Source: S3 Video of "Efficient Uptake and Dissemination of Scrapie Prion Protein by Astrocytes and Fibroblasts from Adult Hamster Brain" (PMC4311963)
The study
The authors grow primary cells from adult Syrian golden hamster brain as neuron-enriched or non-neuronal cultures (the latter mainly astrocytes and fibroblasts). They add scrapie prion protein (PrPres), purified from brains of hamsters infected with the 263K strain and tagged with the far-red dye Alexa Fluor 647, and follow the live cultures by confocal microscopy for up to 5 days to compare how different cell types handle it.

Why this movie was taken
It shows a non-neuronal culture 1 day after sonicated, labelled PrPres was added to the medium. The caption does not say whether the cell is an astrocyte or a fibroblast. One greyscale panel; the signal is taken to be the Alexa Fluor 647 on PrPres, with no cell outline or organelle marker shown. It is a single optical section about 1.2–1.6 µm above the coverslip. The printed clock runs from 0 to 57.7 s over 73 frames, about 0.8 s apart. Scale bar 10 µm.

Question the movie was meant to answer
One day after exposure, how is the labelled PrPres distributed in a non-neuronal cell, and how does it behave over about a minute?

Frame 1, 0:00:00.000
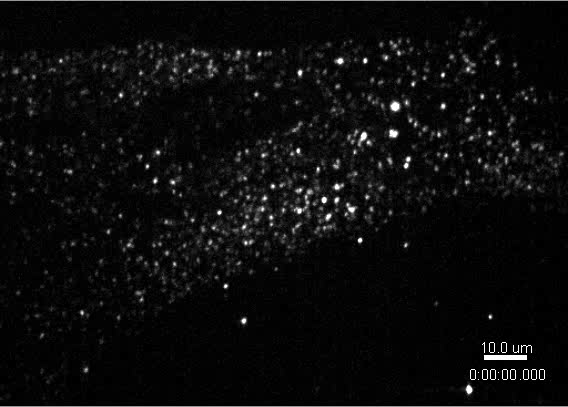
A non-neuronal brain cell, astrocyte or fibroblast, has had a day to take up sonicated PrPres and now carries it as hundreds of separate packets. Such cells normally internalise particles by endocytosis or macropinocytosis and pass them through endosomes to lysosomes. Motors carry these vesicles along microtubules, while acid proteases attack the cargo; PrPres is known for resisting that digestion. The dye reports where labelled material is, but not whether the prion fold survives or whether the cell's own PrP has been converted.

The puncta fill a broad, spread territory with a fairly sharp margin, which fits uptake or binding by the cell rather than random settling. Most are small and dim, with a few larger, brighter bodies among them, perhaps lysosomes that have gathered several aggregates, or big aggregates taken up whole. They crowd into a diagonal swath, while an elongated zone beside it is nearly empty, possibly the nucleus, a thinner region or a gap between cells. A few bright spots lie beyond the margin, probably aggregates stuck to the coverslip.

One frame cannot separate internalised from surface-bound PrPres. The coming minute tests this: directed runs would indicate vesicle transport, whereas stuck aggregates should stay still.

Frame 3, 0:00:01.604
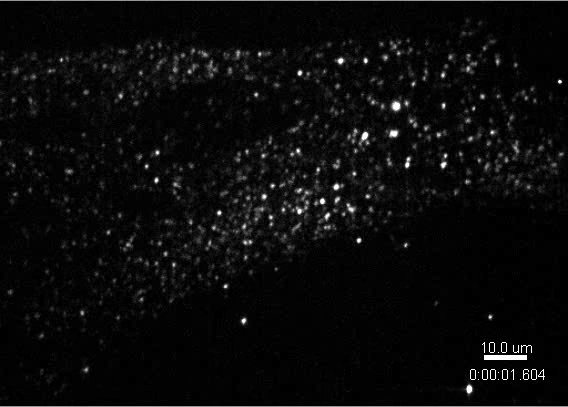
The cell holds most of its PrPres packets nearly in place over these 1.6 s, while a few reposition. The large bright bodies shift by only a few tenths of a micrometre or less, as expected for big, crowded or tethered late compartments. The isolated aggregates farthest from the cell do not move, so stage drift is small and the earlier idea that they are stuck to the coverslip holds.

One packet may have made a run: to the right of the large bodies, a dim spot appears to advance between 1.5 and 2 µm in two steps, brightening until it sits as the lower member of a bright pair. About 1 µm/s is typical of kinesin or dynein carrying a vesicle along a microtubule. Its gain in brightness more likely reflects rising into this thin optical section than gaining cargo, and a second packet coming into focus could mimic the run.

A bright particle also appears near the cell's outer edge, too abruptly to tell whether it is free in the medium or attached.

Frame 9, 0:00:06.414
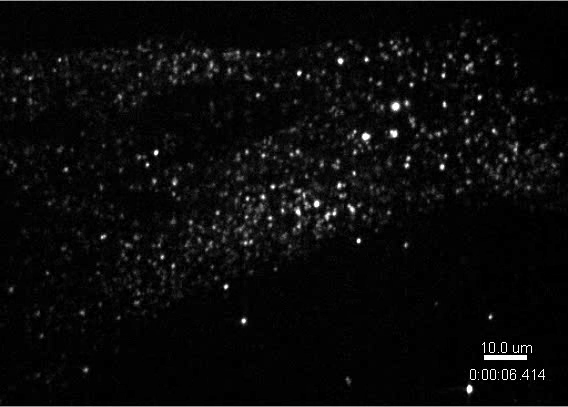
The cell is moving at least one bright PrPres body along a directed path while leaving most others close to where they were. Within the crowded swath, one large packet creeps steadily by about 1.5 µm, roughly 0.3 µm/s, without reversing. Thermal jiggling would rarely look so persistent, so a motor probably pulls this vesicle, perhaps slowed by crowding or opposing motors. The aggregates stuck beside the cell stay fixed, ruling out stage drift. The packet suspected of a fast run has since barely moved as the lower member of its pair, which would fit a run followed by a pause.

Near the largest bodies, an elongated cluster becomes compact and round. Lysosomes can dock or fuse, but two vesicles overlapping, or one turning, would look the same.

The abrupt particle near the outer edge vanished by the next time point, so it was probably unattached. Another appears in the cell-free area and drifts steadily, suggesting that some labelled PrPres is still suspended in the medium after a day.

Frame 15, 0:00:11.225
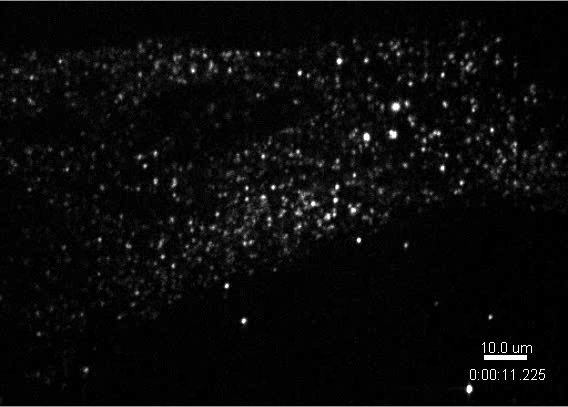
The cell drives one PrPres packet on a fast outbound run. Below and to the right of the large bodies, the upper member of a bright pair leaves its partner and travels about 4.5 µm toward the cell's right-hand end in 3.2 s, roughly 1.4 µm/s, then stops. A motor on a microtubule is much likelier than diffusion. Along the way the packet becomes two dimmer ones whose summed brightness matches the original: one halts about 1.5 µm out and the other runs on. Either a vesicle divided or two that had travelled together parted; an optical image this coarse cannot tell. The partner stays behind and dims.

Near the far end of the crowded swath, another packet moves about 3.5 µm in the same direction in 2.4 s, so such runs are not confined to one spot. The packet suspected of the earliest fast run remains paused in its own pair farther right.

One large body looks two-lobed again, which fits closely apposed or turning vesicles better than completed fusion. The particle in the cell-free area now partly reverses and vanishes, so free or loosely tethered PrPres jiggling through focus is likelier than steady drift. The attached aggregates remain fixed.

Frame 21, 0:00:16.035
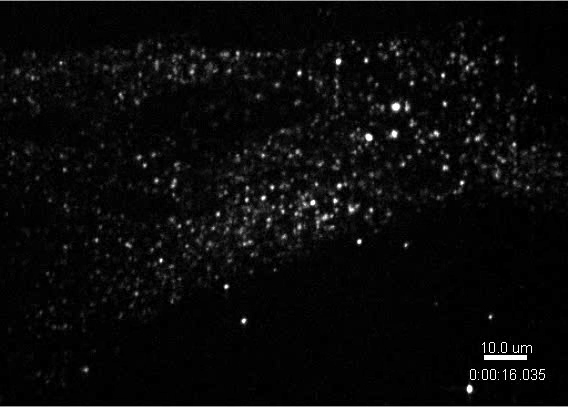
The cell runs two PrPres packets in opposite directions. Near its right-hand end, a bright packet that had held still until about 12 s sets off inward and covers about 3.6 µm in 4 s, roughly 0.9 µm/s, without turning back. Over the same seconds, a packet near the far end of the crowded swath travels about 5 µm the other way, at about 1.3 µm/s. Opposite runs at once cannot come from stage drift or bulk flow; motors on microtubules are the likely cause, and a still packet setting off abruptly suggests a motor engaging. Cells are known to move endosomes in both directions with dynein and kinesin (PMC9845747).

Most other packets only take short steps. At the upper edge of the swath, the upper member of a bright pair shifts roughly 0.7 to 1 µm and stops while its partner dims, and the two packets left from the earlier outbound run creep slowly back. One large two-lobed body looks rounder again, so turning or changing overlap remains likelier than completed fusion.

Above the large bodies, dim packets form a clearer beaded row, perhaps by chance alignment. Outside the cell, a faint particle comes and goes at shifting positions while the attached aggregates stay fixed, supporting some PrPres still being free in the medium.

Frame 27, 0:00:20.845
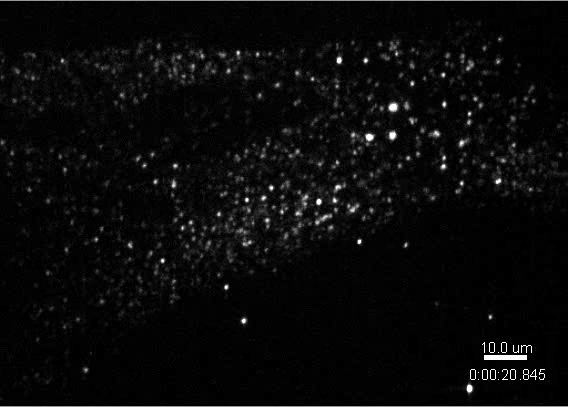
The cell brings two PrPres packets together. The packet running inward from the right-hand end keeps going and by about 18 s reaches one that had been nearly stationary; the two then overlap as one bright, elongated spot that moves on by about 1.5 µm. Late endosomes and lysosomes can dock or fuse when they meet, but overlap in this image would look the same.

In the crowded swath, the same bright packet that crept earlier now moves back the way it came, about 1.3 µm in 4.8 s, roughly 0.3 µm/s, while most neighbours jostle in place. Such slow motion probably reflects motors pulling a bulky, partly tethered late compartment, though no organelle marker confirms this.

The large bodies are not entirely immobile. The uppermost slides about 0.6 µm, mostly within 2 s, and one below it shifts slightly less, while their left-hand neighbour stays put. The attached aggregates also stay fixed, so these are local movements.

To the right of these bodies, the upper member of the bright pair dims and brightens again without leaving its place, as a vesicle bobbing through the section would. The beaded row persists, but no packet travels along it, so it gives no evidence of a microtubule track.

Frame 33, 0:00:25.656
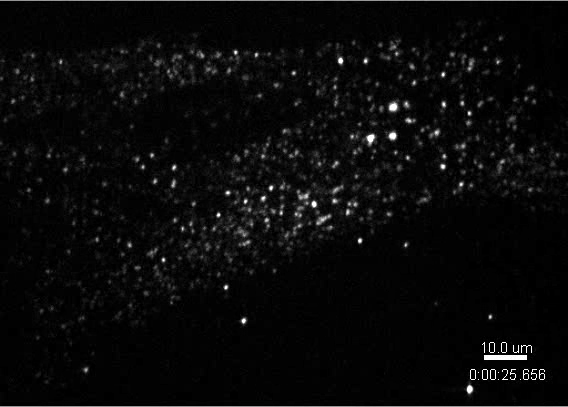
The cell now runs several PrPres packets at once, in both directions. A bright packet at the right-hand end runs inward along the lower margin, covering about 6 µm in 4.8 s at about 1.3 µm/s; it dims but is still moving at the last time point. Below the large bodies, a packet, probably the one that made the fast outbound run and then crept back, reverses decisively: it shoots inward about 5.5 µm between 23.3 and 25.7 s, past the place it started from. In the lower swath, a dimmer packet runs about 5 µm the opposite way. Motors carrying vesicles along microtubules are much likelier than diffusion, which argues that this PrPres is inside the cell. Microtubule polarity is not visible, so dynein and kinesin cannot be told apart.

The bright swath packet advances by under 1 µm, pauses, then reverses by nearly 2 µm in about 2 s, so its earlier persistence was one phase of bidirectional movement. It looks elongated as it moves, which rapid motion during a scan or a passing vesicle could cause.

The two packets that had met near the right-hand end separate again, so they had not fused. The large bodies and attached aggregates barely move.

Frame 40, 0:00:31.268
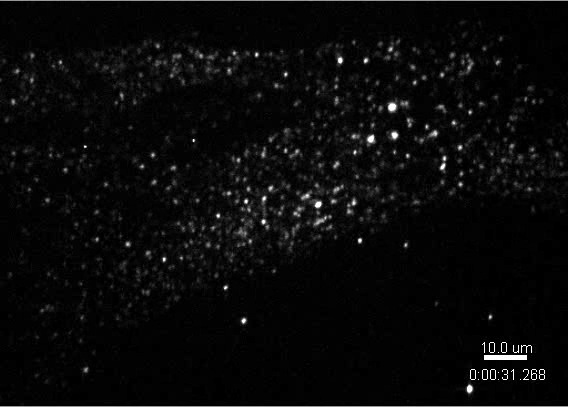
The cell keeps its inward runner moving. The packet on the lower margin, dim but never lost, crosses a stationary packet at 27 to 28 s, reappears on the far side on the same line and has covered another 6.5 µm by 31.3 s, at about 1.2 µm/s. It passes this obstacle with little delay, perhaps because the other packet lies at another depth or on another track.

Two further runs go opposite ways. To the right of the large bodies, a long-still packet starts inward, covers about 3.5 µm in some 3 s and halts. Near the cell's right-hand edge, a dim packet runs about 5 µm outward in 3 s and parks where nothing had been. The cell therefore redistributes PrPres toward its edge as well as inward.

Other cargo is slower. Near the upper margin, a packet that had stayed still for the first 20 s glides nearly 2 µm in 5.6 s through sparse territory, so crowding is unlikely to be its only brake. In the swath, the bright packet steps about 1 µm back, then hovers.

The large bodies shift by less than half a micrometre and the attached aggregates stay fixed. Two tiny, sharp spots in the sparse zones could be noise and do not show PrPres entering a nucleus.

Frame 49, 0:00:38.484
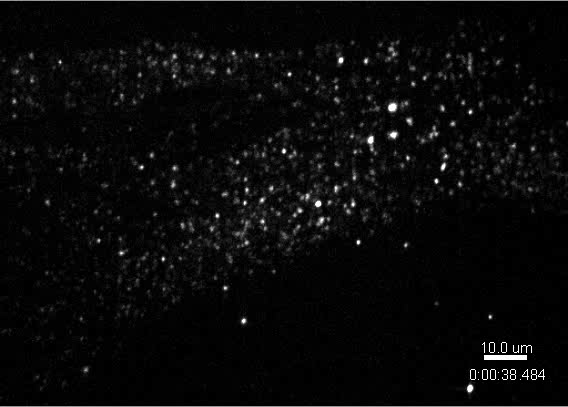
The cell stops its long inward runner and parks it. The lower-margin packet moves its last 1.2 µm by 32.1 s, halts below the bright pair to the right of the large bodies, and brightens in place over the following seconds. In all it has run about 14 µm in some 11 s. Its brightening after the halt more likely reflects settling into the optical section than gaining PrPres. This run-then-pause pattern is how endosomes commonly travel (PMC9845747), though why this one stopped here is unknown.

Near the upper margin, the small packet that glided leftward turns back and travels about 1 µm toward the large bodies over several seconds, then slows. Opposing motors on one vesicle could do this; a return on elastic tethers is also possible. The bright swath packet only hovers, and the packet that ran inward beside the large bodies stays close to where it halted.

Two large bodies become slightly lobed without travelling. A faint thread appears beneath the left-hand one; it could be a membrane tubule, but other parallel streaks make a scanning effect equally plausible.

The two tiny spots in the sparse zones vanish within 0.8 s, supporting noise or passing particles. Brief particles outside the cell indicate PrPres still loose in the medium, while the attached aggregates stay fixed.

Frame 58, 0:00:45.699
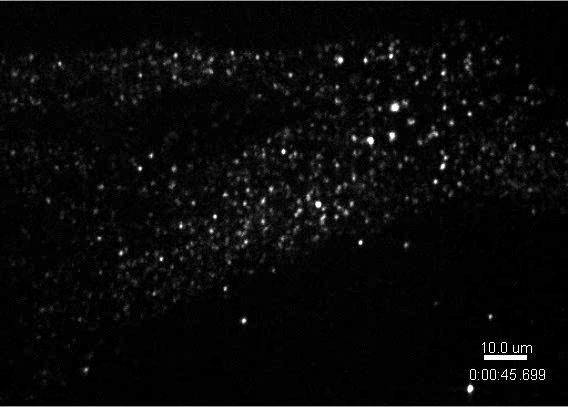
The cell spends these 7 s mostly in a pause phase: no packet makes a long, fast run like those seen earlier. The reversing packet near the upper margin, the bright one in the swath and the parked inward runner all stay within a few tenths of a micrometre, so the same vesicles seem to alternate motor-driven travel with long tethered or stalled periods.

Slower movement continues. A small packet creeps about 2.3 µm over the 7 s until it sits beside the bright swath packet; the two remain distinguishable, so the movie shows an approach but no fusion. In a cluster at the upper margin, a packet shifts about 1.5 µm inward between 40.9 and 43.3 s, then stops. Farther right, two packets brighten almost in place, more consistent with entering the section than arriving along it.

The uppermost large body slides about 0.5 µm, mostly in the last 2.4 s, while the one below shifts slightly the opposite way early on. Their movements are therefore independent, as expected for separately tethered late compartments. The thread under the left-hand body is gone, weakening the tubule idea. Outlying attached aggregates remain fixed.

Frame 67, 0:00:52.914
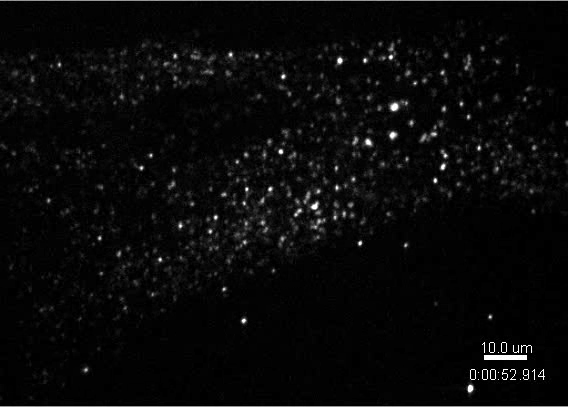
The cell restarts transport of several paused PrPres packets within a few seconds. Near the upper margin, the packet that reversed earlier heads back toward the nearly empty zone: it creeps at first, jumps about 0.8 µm between 49.7 and 50.5 s, then slows, for a total of some 1.7 µm. To the right of the large bodies, the packet that had run inward at 27 to 29 s and then waited leaves its place in the same 0.8 s, and moves on inward by about 2.5 µm, dimmer and blurred. Just below the large bodies, another packet runs about 2.5 µm the other way between 48 and 50.5 s. Because neighbours go opposite ways, cytoplasmic flow cannot explain all of this; motors on separate vesicles fit better, and the shared timing may be chance.

The bright swath packet holds still until 49.7 s, then shifts about 0.8 µm and turns from round to lobed. Fission is possible, but turning or overlap with the small neighbour that had drawn up beside it is likelier, since no piece travels away.

The left-hand large body edges about 0.5 µm late on, so local cytoplasmic shift could contribute to the smaller moves, although the other two barely follow. The attached aggregates remain fixed, excluding stage drift.

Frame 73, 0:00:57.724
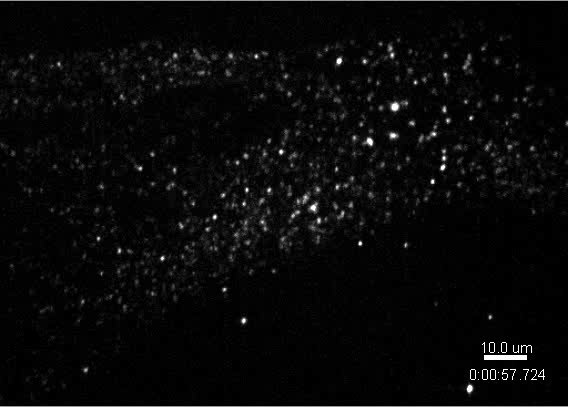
The cell sends one PrPres packet back to where it came from. The packet that had just moved inward beside the large bodies, or one indistinguishable from it, returns about 2.3 µm between 53.7 and 55.3 s, brightening as it reaches its old stopping place. Such an out-and-back trip at about 1.4 µm/s probably reflects opposing motors taking turns, though recoil on an elastic tether cannot be excluded.

Two other restarted packets stall again. The upper-margin packet edges back by about 0.5 µm as it dims, probably leaving focus. The bright swath packet stays within half a micrometre and no piece departs, further supporting overlap or turning over fission. The left-hand large body returns by roughly 0.4 µm, so its last shift was probably local wobble.

To the right of the large bodies, a close pair spreads into an evenly spaced column. A shared microtubule could align them, but none is seen. Just outside the lower margin, a faint particle appears at three successive positions, implying over 4 µm/s if it is one object. Free drift fits better than motor transport.

Over the minute, most PrPres stays local, while a minority of packets alternates long pauses with fast runs in both directions. That fits endosomal or lysosomal traffic, without identifying compartments or showing degradation.

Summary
A day after exposure, non-neuronal brain cell(s) hold PrPres in hundreds of small puncta and a few large bodies. Non-neuronal cells generally take up particles by endocytosis or macropinocytosis and send them along microtubules to lysosomes; PrPres is known for resisting digestion. This movie fits such traffic but marks no compartment.

Most packets stayed local at any moment, but several made fast runs in both directions. One ran outward about 4.5 µm, parting into two packets on the way (6.4–9.6 s), and probably the same one later shot back inward about 5.5 µm (23–26 s). Two packets ran oppositely at 12–16 s. The longest run went inward along the lower margin, about 14 µm at 1.25 µm/s, crossing a stationary packet and then parking (21–32 s). Others ran inward and outward at 26–31 s, and a few restarted near 50 s, one returning by 55 s. One bright swath packet crept at about 0.3 µm/s, came back, reversed and mostly hovered. Alternating motors and tethers probably explain this. The farthest aggregates outside the cell stayed fixed, so stage drift cannot.

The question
Largely answered. Labelled PrPres is spread as discrete puncta across a broad territory, dense in a diagonal swath and sparse in an elongated zone beside it; this pattern persists from 0 to 57.7 s. Over the minute most puncta jostle locally, while a minority alternates long pauses with directed runs of about 3 to 14 µm, mostly at 1 to 1.5 µm/s. The 21–32 s run and the simultaneous opposite runs are the best evidence for motor transport, and hence that these packets are internalised. Two-way, stop-and-go travel is typical of endosomes moved by dynein and kinesin (PMC9845747).

The movie does not show how many of the quiet puncta are internalised, which organelles hold them, whether one cell or several are present, or the cell type. One thin section also loses packets that change depth, so the moving fraction cannot be counted reliably.

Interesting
1. The clearest long runs lie roughly along the long axis of the swath or cell, in both directions, and several begin or end with packets that sit still for many seconds. They may share microtubule bundles with preferred stopping places. Sure of the stop-and-go pattern, less of the alignment, since tracks were picked where they were clearest. Test: a microtubule label with automated tracking, and nocodazole.

2. The left-hand large body ends nearly 2 µm from its starting place (0 versus 57.7 s), most of it by 26 s, while the uppermost returns almost to its origin. A late compartment may be slowly hauled or carried by local cytoplasmic flow. Moderately sure, because its changing lobes blur its centre. Test: LAMP1 label, longer tracking, nocodazole.

3. Two bright puncta just beyond the lower margin shift outward by roughly 0.7–0.9 µm, mostly after 25 s, while farther aggregates stay fixed. They may be held by an unseen thin cell edge rather than stuck to the coverslip. Fairly sure of the shift, unsure of the cause. Test: a membrane dye, plus surface quenching or protease to separate bound from internalised PrPres.

4. The nearly empty elongated zone keeps its position all minute, and few packets enter it. It could be a nucleus, a thin region or a gap between cells. Sure that it persists, not what it is. Test: nuclear and membrane dyes with a z-stack.

